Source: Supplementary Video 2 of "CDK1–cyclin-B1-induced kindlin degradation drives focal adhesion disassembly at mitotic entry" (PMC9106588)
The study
The authors ask how cultured adherent cells remodel their integrin-based focal adhesions and their shape when they enter mitosis, and what part the integrin-activating adaptor protein kindlin plays in this.

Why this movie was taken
It is the wild-type reference for comparison with cells carrying altered kindlin-2. The cells are immortalised mouse fibroblasts whose own kindlin-1 and kindlin-2 genes were deleted and which express EGFP-tagged wild-type kindlin-2 (label K2-WT) instead. They were seeded on fibronectin, held at the G2/M border with the CDK1 inhibitor RO3306 for about 20 h, then washed and filmed immediately. Phase contrast only; the EGFP is not shown. Left: overview field with a white box; right: the boxed area enlarged. Scale bars 50 µm (left) and 30 µm (right). One frame every 5 min; the printed clock runs from 0 to 195 min after release.

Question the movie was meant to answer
What do the shape and attachment of these cells do after release from the block, do the cells divide, and how long does it take?

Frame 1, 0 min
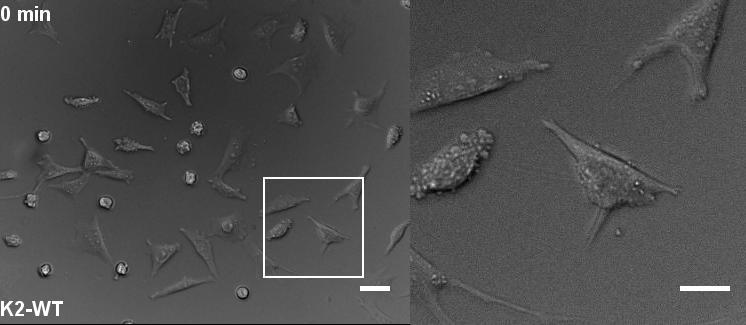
These fibroblasts hold onto fibronectin through integrins, which talin and kindlin bind from inside the cell to switch them into a high-affinity state and link them to actin in focal adhesions. EGFP-tagged wild-type kindlin-2 is their only kindlin-1/2 source, so spreading here depends on it; phase contrast shows the resulting shape, but not the adhesions themselves. RO3306 has held CDK1 inactive, leaving cells with replicated DNA stalled before mitosis. The drug may also have loosened their grip: in HeLa cells CDK1 inhibition itself shrinks adhesions and stress fibres (PMC6122981). Washing it out should let CDK1–cyclin B activity rise. In other adherent cells mitotic entry takes down most remaining focal adhesions while cortical actomyosin stiffens and the cell rounds, often leaving thin retraction fibres that guide respreading. The movie tests whether and when these cells do this and divide.

At release most cells are still in the interphase form: flat, low in contrast and anchored by tapering processes. The central boxed cell is stretched between three such arms, so its attachments evidently still bear tension. The population is not uniform, however. The cell beside it is more compact and covered in bleb-like bumps, suggesting a contractile or stressed cortex, and at least eight scattered cells are already round or nearly so. Those could be early mitotic entrants, poorly attached or dying cells; one frame cannot distinguish them, and no division is yet evident.

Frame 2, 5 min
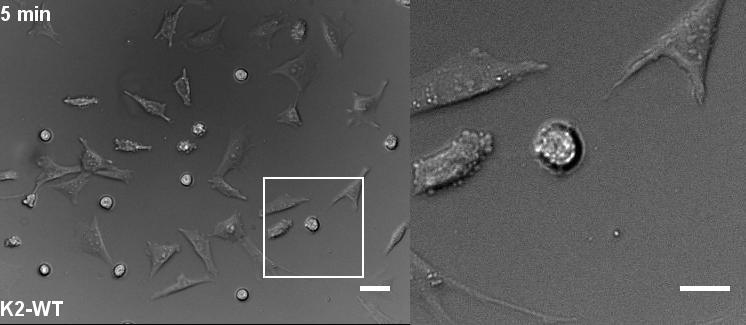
The central boxed fibroblast has given up its spread shape within a single 5-min interval: its three arms are gone and it is now a compact, strongly refractile sphere. Collapse this fast suggests its adhesions lost their grip while actomyosin pulled the cell in, rather than slow edge retraction. The body settled toward its former longest arm, so the anchors at the other two probably failed first. Returning CDK1 activity could drive this: in other cells the CDK1 substrate Ect2 activates RhoA in prophase and makes the cortex stiff and round (PMC3763371). But interphase cells that lose part of their adhesion also round up by actomyosin contraction (PMC10165398), so wash-induced detachment could look the same. No retraction fibres are resolved here, so mitotic entry still needs confirmation by division.

The response is not synchronous. Another cell, at the edge of the overview, has also become round, while most remain spread; the boxed neighbour is still elongated and blebbed, and another keeps well-defined tapered processes. Adhesion is therefore being lost cell by cell, not across the whole culture. No cell has visibly divided.

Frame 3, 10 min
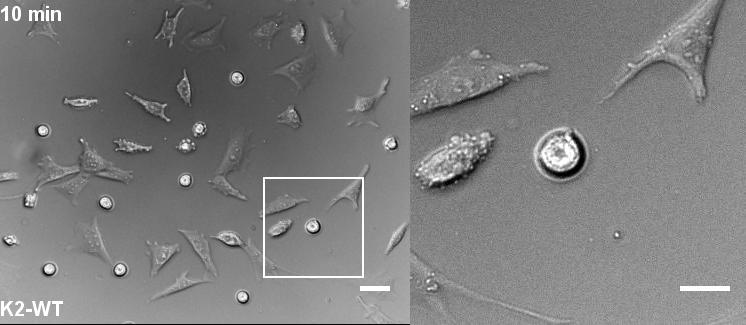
The central boxed fibroblast stays round and shows no renewed spreading, so its collapse was not a brief recoil. Its body has shifted a few micrometres while its spread neighbours stayed in place, suggesting only weak or flexible tethering. Persistent rounding fits mitosis, in which low adhesion and a tense cortex typically hold the sphere while the spindle assembles, but detachment would also fit. Its sharper, smoother rim may partly reflect a focus change.

Outside the box, the broad fibroblast to its left has drawn its body into a narrow, more refractile spindle while still keeping a tapered end. This cell is probably losing adhesions in stages, with actomyosin pulling in the less anchored margins first. The boxed neighbour is slightly more compact but still covered in blebs, showing cortical contraction without complete release.

Several other round cells also moved slightly in different directions, as expected of loosely held cells. Most others remain spread, and none has visibly divided.

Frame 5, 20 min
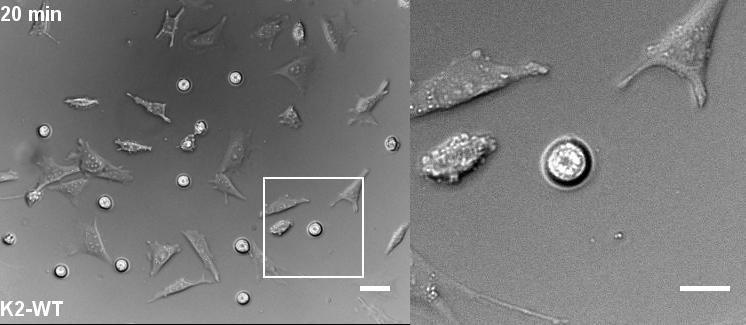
More fibroblasts are now completing the collapse into spheres, each on its own schedule. The narrowed cell just left of the box became round by 15 min, its body settling toward its tapered end. That supports staged release, with the last anchor setting where the cell ends up. Farther up the overview, a small spindle passed through a teardrop with one residual tail at 15 min and was spherical by 20 min. Once most anchors fail, actomyosin tension apparently gathers the rest in about 5–10 min. Repeated rounding of previously attached cells favours mitotic entry over chance wash damage, though only division will prove it.

The boxed round cell has lost a small surface bulge, consistent with an evenly tense cortex. Its blebbed neighbour remodels its blebs without rounding, so the cortex is active while some attachment holds. The branched cell above has shortened one arm by roughly 10–15 µm but keeps its other, a local loss of grip. No cell has divided.

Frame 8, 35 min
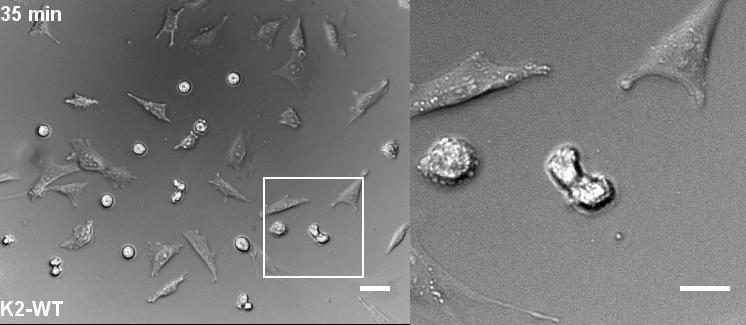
A cleavage furrow now shows that the boxed fibroblast's rounding was mitotic, not wash damage. Still a sphere at 25 min, it had pinched into two similar lobes by 30 min, some 25 min after it rounded. By 35 min the lobes have lengthened but remain joined at the waist, so abscission is not evident. The furrow implies that chromosome segregation began shortly before: in other cells, APC/C destroys cyclin B, CDK1 activity falls, and the spindle directs RhoA to build a contractile ring at the equator.

At least three other round cells also became two-lobed between 30 and 35 min, near the overview's centre, lower left and bottom edge, so several cells finished mitosis almost together. All three were already round or nearly so at release.

Rounding is not always mitotic, though. The right-edge cell that rounded at 5 min roughens and puts out projections from 25–30 min without a furrow, and a blebbed round cell near the centre has flattened the same way. Both probably contracted and then regained contacts.

Others are only now entering: a spindle-shaped cell left of centre became spherical by 35 min. The blebbed boxed neighbour has also drawn in, briefly showing a thin spike that may be a retraction fibre, so its attachment is now yielding. Neither lobe in the box has respread.

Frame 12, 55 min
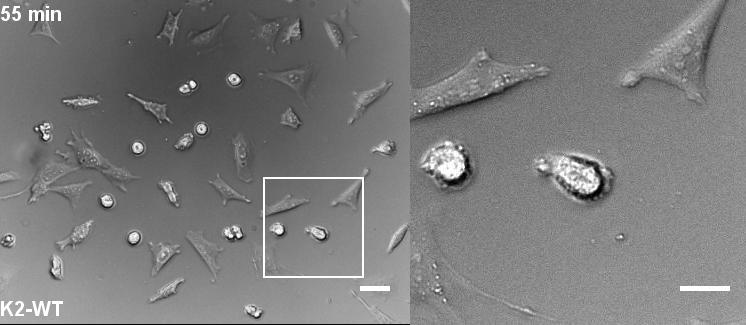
The two lobes of the boxed fibroblast have closed up after furrowing instead of moving apart. At 40 min the upper lobe still had its own complete round border, overlapping the other; by 45 min they formed one oval, a notch and a dark cleft between two granular masses showed again at 50 min, and by 55 min there was a single oblong body with a small protrusion at one end. The border and the returning cleft suggest two daughters pressed together, probably still linked by a bridge. Furrow regression to a binucleate cell is also possible, though in human fibroblasts furrows regress only before late ingression (PMC5823655). The furrow therefore supports mitotic exit, not completed cytokinesis. The protrusion may be a polar bleb or the start of reattachment.

The furrowed cells near the centre and lower left also lengthened into more unified bodies, the central one less refractile, suggesting early respreading. New furrows appeared at 40 min in an upper cell, about 20 min after it rounded, and by 55 min in the cell just left of the box, about 40 min after it rounded, so time spent as a sphere varies twofold. Several cells remain spherical. The boxed neighbour extended and withdrew protrusions before rounding by 55 min, perhaps entering mitosis late.

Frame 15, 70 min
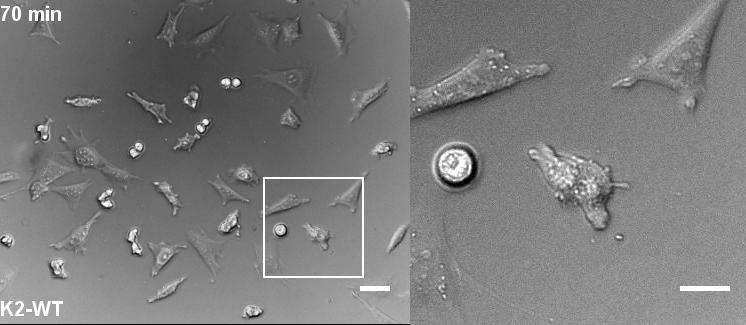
The boxed fibroblast is now rebuilding its grip on fibronectin. It lost its refractile rim from 60 min, lay flatter by 65 min, and by 70 min had pushed out several protrusions in different directions. That is about an hour after rounding and 30–40 min after furrowing. In other mitotic cells integrins can still bind matrix with kindlin and talin, but cannot couple to actomyosin, which prevents spreading (PMC10104879). So falling CDK1 activity probably restores that coupling here while the cortex relaxes and actin drives protrusion. Two granular masses share one outline, so overlapping daughters and a binucleate cell both remain possible.

A second wave is leaving mitosis: several spheres furrowed between 60 and 70 min, and an upper one now forms two distinct round lobes, the clearest division so far, though a thin bridge could persist. At least three of them, including this one, had been round since the first 5 min, so they stayed round for about an hour. Either they lost adhesion before entering mitosis or their spindles took longer to finish. The boxed neighbour has lost its blebs and become a smooth sphere, consistent with late mitotic entry.

One spread cell above the box rounded by 60 min but was flattening again by 70 min without a visible furrow. That is too brief for ordinary mitosis, so rounding alone is not proof of entry.

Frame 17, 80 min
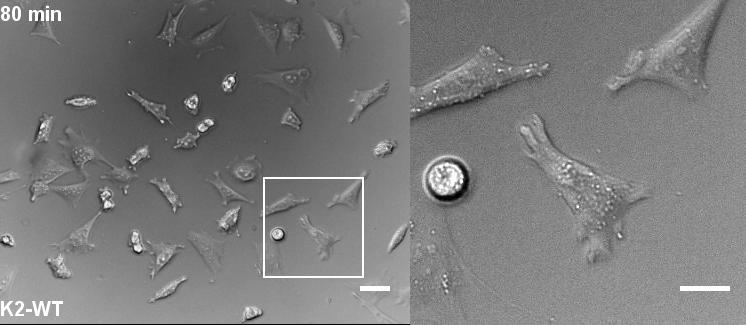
The boxed fibroblast has moved from first contacts to full spreading: it grew from roughly 60 to 90 µm long between 70 and 80 min and flattened enough to lose most of its bright relief. It now pulls out in opposite directions, with a forked end and two broader extensions at the other, so new adhesions are probably bearing actomyosin tension again while actin drives the tips outward. Its granules lie within a single outline and no boundary between sisters can be seen. Two flattened daughters that overlap would look the same as one binucleate cell, so the outline cannot settle how cytokinesis ended; nuclei are not resolved.

The upper pair I called the clearest division has also drawn together, forming one oval by 80 min, so sister lobes commonly close up after furrowing. Another furrowed cell, left of centre, elongated and flattened within the same 10 min, whereas others remain two-lobed. The boxed neighbour stays a smooth sphere without a furrow, consistent with early mitosis or an arrest there.

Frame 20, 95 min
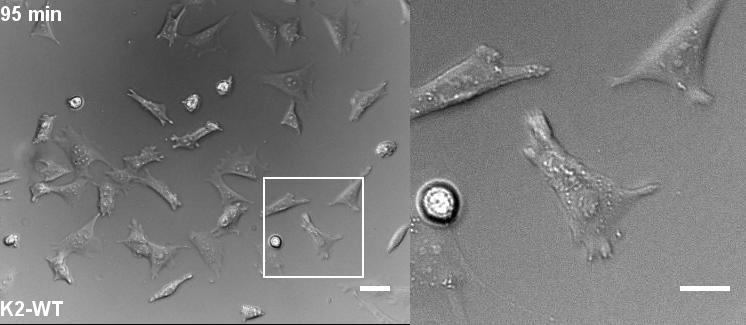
Mitotic exit is giving way to widespread re-adhesion, as if integrin anchorage returns quickly once the cortex relaxes. Furrowed fibroblasts left of and below the centre lengthened by 85 min and had flattened by 90–95 min, losing their refractile lobes. Some now touch or overlap neighbours, so daughter number can't be counted reliably. The upper cell that furrowed at 40 min is an exception: it still forms one rounded body, so its furrow may have regressed.

The boxed fibroblast has reached a plateau at about 95 µm long and now remodels its ends: its fork narrowed at 85–90 min and then fanned out again, while the opposite end divided into short fingers. Adhesions there are probably turning over as actin protrudes and actomyosin pulls back. Two rounded, granular areas, one toward each end at 90 min, could be two nuclei. They fit two overlapping sisters or one binucleate cell.

Entry still continues: an upper-left spindle-shaped cell held its form through 90 min, then became spherical by 95. The boxed sphere remains unfurrowed about 40 min after rounding. That is longer than its neighbour's 25 min, but the cell left of the box also needed about 40, so an arrest is not yet indicated.

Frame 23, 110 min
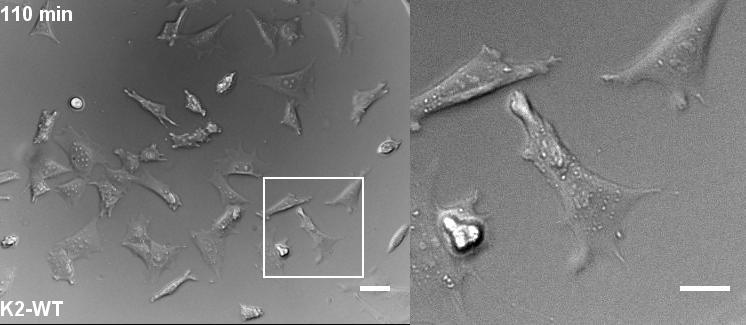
The boxed neighbour's sphere has finally left its rounded state, so it was not permanently arrested. It was smooth at 95 min, then became irregular and heavily blebbed at 100 min, about 45 min after rounding. By 105 min a tapered, flatter part projected beside a refractile lobe, and by 110 min a thin, spiky sheet was spreading from the lobed body. Mitotic exit probably weakened the cortex locally before adhesion resumed. Blebbing could also signal apoptosis, but the new sheet argues for a living cell. No clean equatorial furrow was visible, so division isn't established.

The boxed fibroblast passed its apparent plateau, reaching roughly 110 µm. Its fork merged into one narrow arm that lengthened toward a neighbour, while the opposite end's fingers gave way to a broader sheet, as expected if adhesions are being selected and rebuilt. From 105 min it also differs along its length: a thick, granular part carries the arm and a thin, flat part carries the sheet. Two overlapping sisters pulling in opposite directions would explain this better than one cell.

Two refractile upper cells have also drawn out into tapered shapes, while the late-rounding upper-left cell remains spherical without a furrow.

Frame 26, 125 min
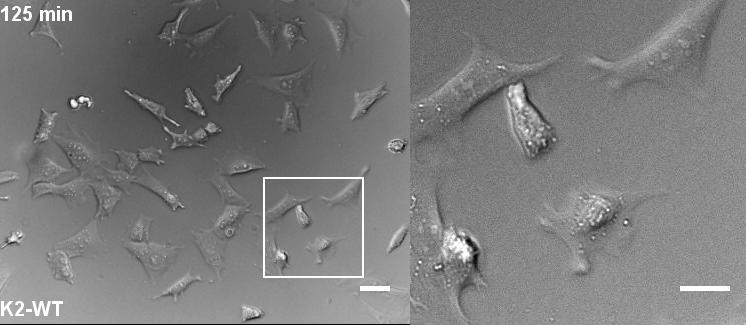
The boxed fibroblast has come apart into two cells. The thick granular part and the thin flat part were still joined at 115 min; by 120 min only a narrowed joint remained between them, and by 125 min roughly 35 µm of bare substrate separated two bodies. Such fast parting suggests that a link under tension gave way and both sides recoiled. Most likely these are daughters that stayed joined or overlapping after the furrow at 30 min, then pulled apart on re-formed adhesions. A regressed furrow later torn apart by traction is possible, and a bridge too thin to resolve could persist. Visible separation took about 2 h from rounding, which is not slow: adherent human fibroblasts take 2–3 h to complete division (PMC5823655). In the same fibroblasts, crawling daughters on stiff fibronectin can rupture the bridge by traction, so tension is a plausible cause here but is not measured.

The late-rounding upper-left cell elongated by 120 min and was lobed by 125, about 25–30 min after rounding, matching the boxed cell's furrow timing. The boxed neighbour's refractile part showed two rounded lobes at 115 min, a possible furrow, then one mass again by 120. It extends tapering processes, so it is re-anchoring while its division remains unproven.

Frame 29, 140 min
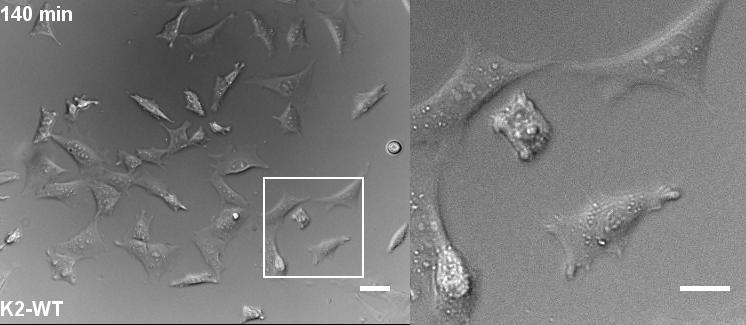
The two bodies that parted in the box stay separate for 15 min, which supports completed division, but they rebuild adhesion unequally. The lower daughter spreads efficiently: its raised, granular centre flattens by 135 min, its slender arm becomes a broad one and small fingers keep forming along its margins, so new integrin contacts probably now carry tension across about 80 µm. The upper daughter stays refractile. It keeps a tapered end near the neighbouring fibroblast at 130 min, then pulls in to a compact, knobbly body about 35 µm long, probably because few of its contacts hold against cortical contraction.

The boxed neighbour loses its lower processes by 130 min and becomes a raised oval lying against the curved margin of the adjacent flat cell, so contacts were lost there as well as gained.

Elsewhere, a cell near the centre that furrowed at 70 min parts into two by 140, so visible separation again comes long after furrowing. The late-rounding upper-left cell now sends out processes, about 45 min after rounding. At the overview's right edge, the rough cell that rounded briefly just after release is round again by 130 min and smooth by 135, a possible late mitotic entrant or a detaching cell.

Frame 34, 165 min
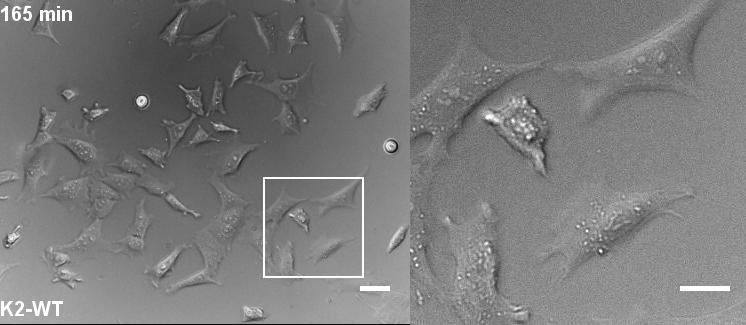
Respreading now succeeds even in the laggards, and sister cells elsewhere pull apart. The boxed neighbour flattens abruptly: a refractile body at 145 min, it ruffles at 150 and is a broad, low-contrast sheet by 155, then extends blunt lobes and a foot. Its new contacts probably outcompeted cortical contraction at last.

The lower daughter flattens and lengthens to about 100 µm. The upper one stays raised but extends, retracts and re-extends a spike, reaching about 50 µm, so it is still testing anchorage.

The late-rounding upper-left cell separates into two bodies at 145–150 min, only 25–30 min after furrowing, with one briefly round before respreading. An elongated upper cell that furrowed at 60 min parts by 160–165, about 100 min after. From 160 min a cleft also marks off the raised end of the long central cell, one of the first to furrow, at 30 min. How soon sisters visibly part therefore varies several-fold, as it might if separation waits on how hard they pull apart. A nearby spindle cell rounds by 155 min, a possible late entrant; the right-edge sphere remains unfurrowed.

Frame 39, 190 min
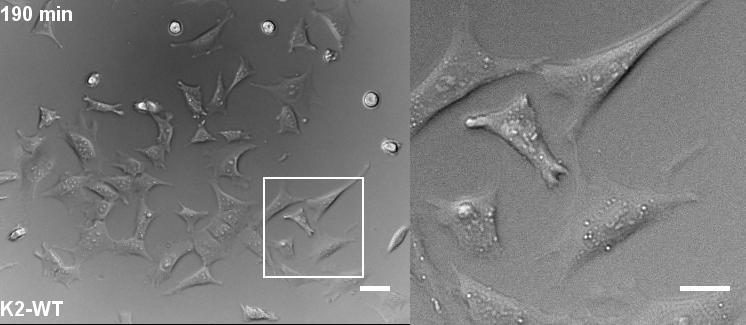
Division and re-adhesion are both still running. The right-edge sphere furrows by 170 min, about 35–40 min after becoming round and smooth, and the sphere left of centre by 180, about 25 min after rounding, so both were mitotic entrants. By 190 the latter is elongating while its sides still touch. The long central cell that furrowed at 30 min has parted by 180. Meanwhile two upper fibroblasts and one at the right collapse into spheres by 175–180 min, suggesting that release from the block, or the path into mitosis, is very uneven. One of the upper-left sisters also rounds at 185 min, only about an hour after its mother furrowed; that must be loss of grip, not another mitosis.

The boxed neighbour comes apart between 170 and 175 min into two granular bodies. That supports division some 2 h after it rounded, much like the boxed cell, though an overlapped cell being uncovered remains possible. The upper body then contracts and grows a raised bump.

The upper daughter is anchoring better: it reaches roughly 65 µm, with a fanned, then forked foot. The spread fibroblast above loses its lower-right corner at 175 min, leaving a straight, probably tension-bearing edge as it ruffles elsewhere.

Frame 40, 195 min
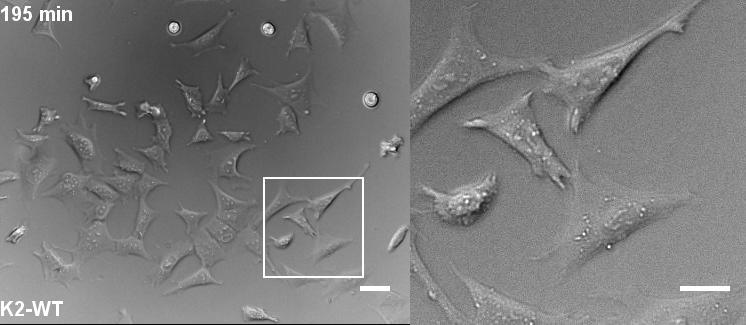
The last interval shows adhesion still being lost and rebuilt at the same time. The upper body from the boxed neighbour's separation abruptly gives up its flat sheet and becomes a raised crescent, held by a tapered process at each end with blebs along its lower margin. Its lower contacts probably failed while actomyosin pulled the cell toward the two surviving anchors. This is partial release, without evidence of another mitosis. The fibroblast above likewise withdraws its thin lower extension into a short, thick stub. The upper daughter does the reverse, flattening further as its forked foot sends out fingers, and the upper-left sister that rounded at 185 min projects a process again.

The furrowed right-edge cell now extends several projections, about 25 min after furrowing, while the three late spheres show no furrow after 15–20 min.

Overall, cells seen to round and then divide furrow about 20–40 min later and regain adhesion; those already round at release furrowed between 30 and about 65 min. Sisters part visibly from about 30 min to 2.5 h after furrowing, and a few cells round and respread without dividing. Kindlin-2's own contribution needs the altered-kindlin comparison.

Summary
These fibroblasts hold fibronectin through integrins, which talin and kindlin activate and link to contractile actin. After RO3306 washout, returning CDK1 activity probably tightens the cortex and loosens this grip, which the drug itself may have weakened. The central boxed cell, spread at 0 min, was a sphere by 5 min and furrowed by 30. Its lobes closed up by 55 min. It was flattening and protruding by 60-70 min and well spread by 80, probably as falling CDK1 activity let integrins couple to actin again. Two zones showed from 105 min, and at 120-125 it parted into two bodies, which spread unequally.

Its neighbour took a slower route: round by 55 min, blebbing at 100, flat by 155 and apart by 175. Elsewhere, several cells furrowed at 30-35 min and more at 40-70. Others rounded as late as 175-180, and some stayed spread throughout. A few rounded and respread without a furrow. By 195 min most cells were attached again, though individual contacts were still failing and re-forming. Adhesions and CDK1 activity are inferred from shape, not seen. Lengths follow the enlarged panel's scale bar; the overview bar would make them 15-20% shorter.

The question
The movie answers clearly for shape, and partly for attachment and division. Many cells lose their spread form, round, furrow 20-40 min later and respread. Cells already round at release furrowed between 30 and about 65 min. In the box, 0 and 5 min show rounding, 30-35 the furrow, 60-80 respreading and 120-125 separation. Furrowing there took about 30 min from release, recovery of a spread form 70-80, and visible separation about 125. Late entrants ran later: one rounded at 95 min, furrowed by about 120-125 and parted by 145-150. Division is well supported, but chromosomes and abscission are not visible, and overlap prevents reliable counting. One upper cell furrowed at 40 min yet stayed a single body to the end, so not every furrow clearly gave two cells. Without adhesion markers or altered-kindlin cells, kindlin-2's role remains unanswered.

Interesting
First, sisters can respread within one outline long before parting, as at 80 and 125 min in the box. Visible parting came about 30 to 150 min after furrowing in five cells. The boxed cell's 95 min is not abnormal, since adherent human fibroblasts take 2-3 h to complete division, and traction can rupture their bridge (PMC5823655). I am confident of the spread in times, less of the cause. Labelled membrane, tubulin and ESCRT-III, with cells on weakly adhesive patterns or given a myosin inhibitor after furrowing, would separate traction from abscission and from furrow regression.

Second, rounding is not the same as mitosis. The right-edge cell rounded at 5 min, respread without a furrow, then rounded again by 130 and furrowed at 170. I am fairly sure of this sequence. The first rounding was probably contraction after the wash, since partial loss of adhesion alone can round interphase cells (PMC10165398). A chromatin or CDK1 reporter would tell the two apart.

Third, the boxed sisters re-anchored unequally: at 140 min one was spread while the other stayed raised, still the shorter at 190. Unequal adhesion machinery or local crowding could explain this. The difference is clear, but it is one pair. Imaging EGFP-kindlin-2 in many pairs on isolated patterns would test both.

